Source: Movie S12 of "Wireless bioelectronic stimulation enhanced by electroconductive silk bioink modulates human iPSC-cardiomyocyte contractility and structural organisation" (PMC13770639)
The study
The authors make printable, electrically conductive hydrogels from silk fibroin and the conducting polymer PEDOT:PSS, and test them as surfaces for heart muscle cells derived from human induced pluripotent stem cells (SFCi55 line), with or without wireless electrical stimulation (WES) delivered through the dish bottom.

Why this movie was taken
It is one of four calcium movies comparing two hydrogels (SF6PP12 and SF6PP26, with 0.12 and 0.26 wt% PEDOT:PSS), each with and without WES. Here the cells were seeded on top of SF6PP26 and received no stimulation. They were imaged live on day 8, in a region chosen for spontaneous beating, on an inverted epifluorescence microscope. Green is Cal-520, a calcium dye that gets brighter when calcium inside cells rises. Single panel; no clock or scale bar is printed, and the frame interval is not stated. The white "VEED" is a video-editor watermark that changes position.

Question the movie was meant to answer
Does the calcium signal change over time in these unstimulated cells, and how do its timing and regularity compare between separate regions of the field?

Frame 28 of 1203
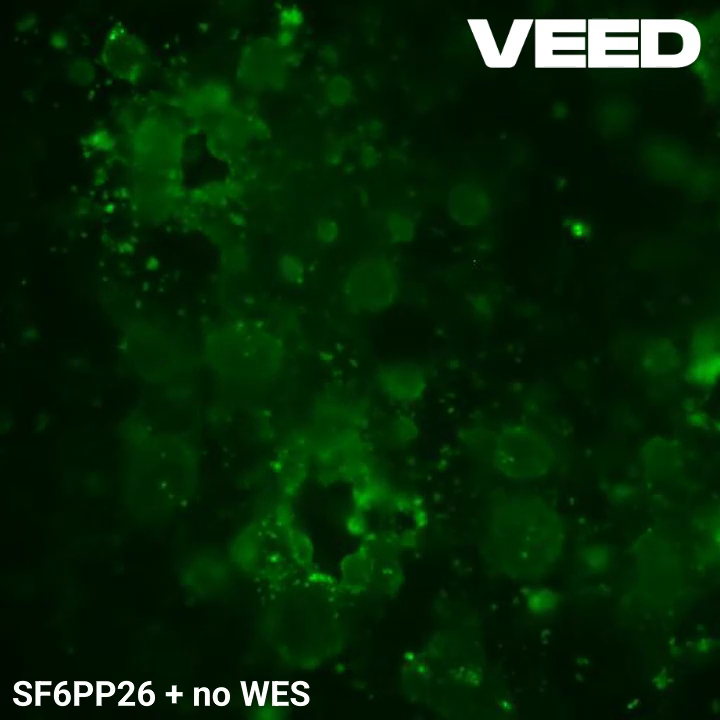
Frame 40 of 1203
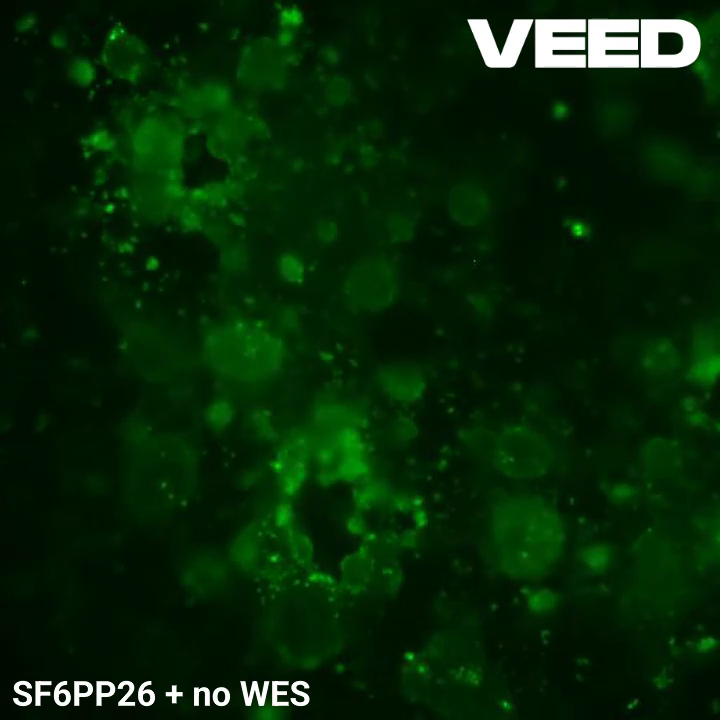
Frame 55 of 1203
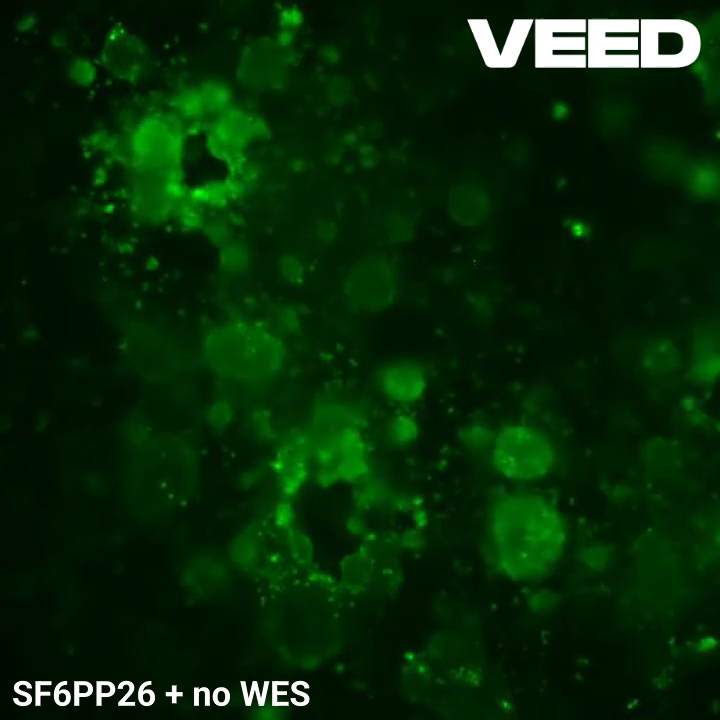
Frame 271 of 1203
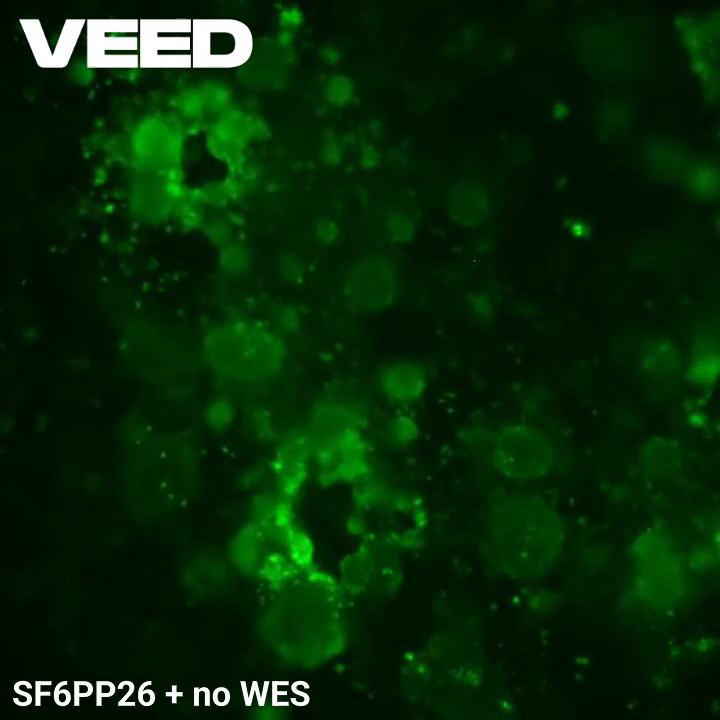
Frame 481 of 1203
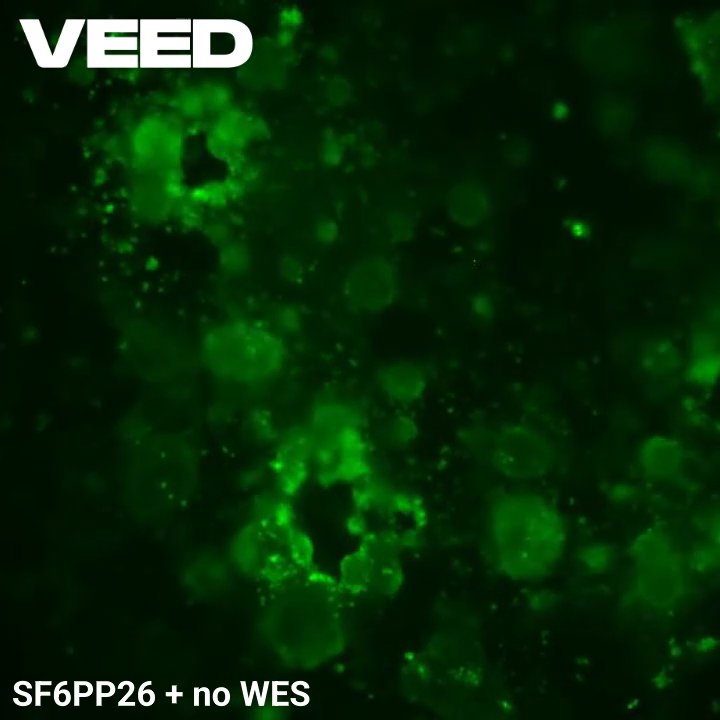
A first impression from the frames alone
A small body repeatedly fires ahead of the bigger large body and may pace the pair. The notes treat the small bodies as independent and look for the pair's driver in the far-lower rim, whose lead later drifted from about 12 to over 20 frames. The close-ups suggest a better candidate. The small body is bright while the bigger large body is still dim at frames 28-35, 206, 378, 549, 823, 995 and 1166. Both are up at about 40, 138, 309, 481, 652-655, 926 and 1098. The bigger body is high with the small one faded at 55, 412, 755, 1029 and 1201. The sampled bright frames imply a repeat of about 86 frames, close to the pair's 85-93. I find no sampled frame where the bigger body rises before the small one. Inference: the sequence small body, bigger body, neighbour could be a weakly coupled chain starting in a minor cell, or oscillators with matched periods. Sheets about 34 frames apart cannot give the exact lag.

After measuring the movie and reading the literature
Small cell clump fires ahead of bigger neighbour
In one movie of unstimulated heart-cell clumps, a small clump flashed before its bigger neighbour on 14 of 14 beats, but the head start stretched from about 13 to 24 frames, so the movie does not show that the small clump sets the pace.

The test that matters most came out against the pacing claim. If the small body paced the bigger one, its head start should stay bounded. It stays near 15 frames for eight beats and then grows to 24. The total range is what two unlinked bodies with these beat variances would produce (p 0.56), and long lags are not corrected on the next beat. Ablation, gap-junction block and longer recording cannot be done here, so cause and route are untested.

The first reader's observation itself holds. The small body fires once per beat of the bigger body and is first in 14 of 14 beats; the upper neighbour is third in 14 of 14. Mean periods are 87.6, 88.4 and 88.2 frames. The bigger body and upper neighbour look like a true pair: their lag stays near 10 frames, more confined than chance (p 0.002).

One result favours a small-to-big link. Over 13 intervals the two bodies lengthen and shorten together (detrended r 0.57, p 0.019). No single interval carries this, and it survives re-timing by three other bodies' beats. But 2 of 43 distant pairs with similar periods do as well, one of 12 circular shifts does better, and one neighbouring pair correlates more strongly while its lag ranges over 60 frames. The period match is also unremarkable: 2 of 36 distant bodies share it within about 1%, and the bigger body has many neighbours.

None of three other calcium movies showed such a leader among the pairs listed. mmc11 shows firmly coupled patches with lags steady to about one frame and correlations of 0.98-1.0, a standard this pair does not reach; listed neighbours in mmc10 drift.

I give weak coupling about 0.5, accidental period matching 0.45, and pacing by the small body 0.2. Simple conduction is unlikely: published delays through fibroblast bridges are milliseconds, whereas this lag is 15-27% of a cycle and changing.

The source text gives averaged two-ROI delays for this condition, with no text found on firing order or lag drift. Fig. 7F, which plots this movie, could not be opened. The nearest opened paper, PMC3123623, already describes weakly joined beating groups that lose and regain synchrony. What remains new is one pair in one field, described but not explained.

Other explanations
1) Uncoupled oscillators with nearly matched periods, about 0.45. FOR: late drift of 1.3 frames/beat, chance-sized lag range, paired period difference p 0.038; 2 of 36 distant distinct bodies share the period within about 1% and 14 distinct bodies lie within 170 px of the bigger body, so a match by accident is not rare. AGAINST: shared interval variation (p 0.019 detrended; about 5% base rate).
2) Small body triggers the big one by simple conduction (the strict form of pacing), below 0.1. FOR: order 14/14. AGAINST: lag drifts; the longest junction delay I found was 11 ms through two fibroblasts, while 13-24 frames would be about 0.45-0.8 s if playback is 30 fps and real time (assumption; rate not stated). Loose entrainment by the small body is the rest of the 0.2.
3) Hidden or out-of-focus common driver, about 0.12, inside the 0.5. FOR: would give shared variation. AGAINST: no visible body with a fixed earlier lag found; out-of-plane cells cannot be tested.
4) Timing artefact or optical bleed, about 0.05. AGAINST: other-body clocks; fluorescence change 4.5 in the gap against about 54-56 in the bodies.
5) Mechanical coupling: precedent in spheroids; untested here.

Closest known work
Nearest: PMC3123623 (opened, passages). Cardiomyocyte networks joined through fibroblasts synchronise and sometimes lose and regain synchrony; delays 0.03-11 ms in Table 1. Same: weakly joined beating groups. Differs: known bridge, far shorter delay.
PMC5684290 (opened, passages): in silico, coupled cells tune to the steadier cell and one stable cell can set a group. Same: a minor pacemaker; here the small body is barely steadier (SD 1.4 vs 1.7). Differs: model.
PMC8313529 (opened, passages): spheroids without direct contact synchronise mechanically under compression and drift without it. Differs: imposed compression.
PMC8178324 and PMC12900431: openings only.
Left as new: only the description of one pair whose leader's head start lengthens beside a link that stays fixed.

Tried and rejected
Far-lower rim as driver: lag ranges over 42 frames. Nearby small bodies with periods of about 68 and 50 frames: they slip past. Frame-timing jitter: rejected with other-body clocks and a shuffled-clock null. Lag confinement as proof of small-big locking: fails. First-eight-beat confinement alone: p 0.089, not significant. Restoring force on the lag: none found in 13 intervals. Entry point of the wave: below sampling. A check ran out of memory after starting and was redone as a check.

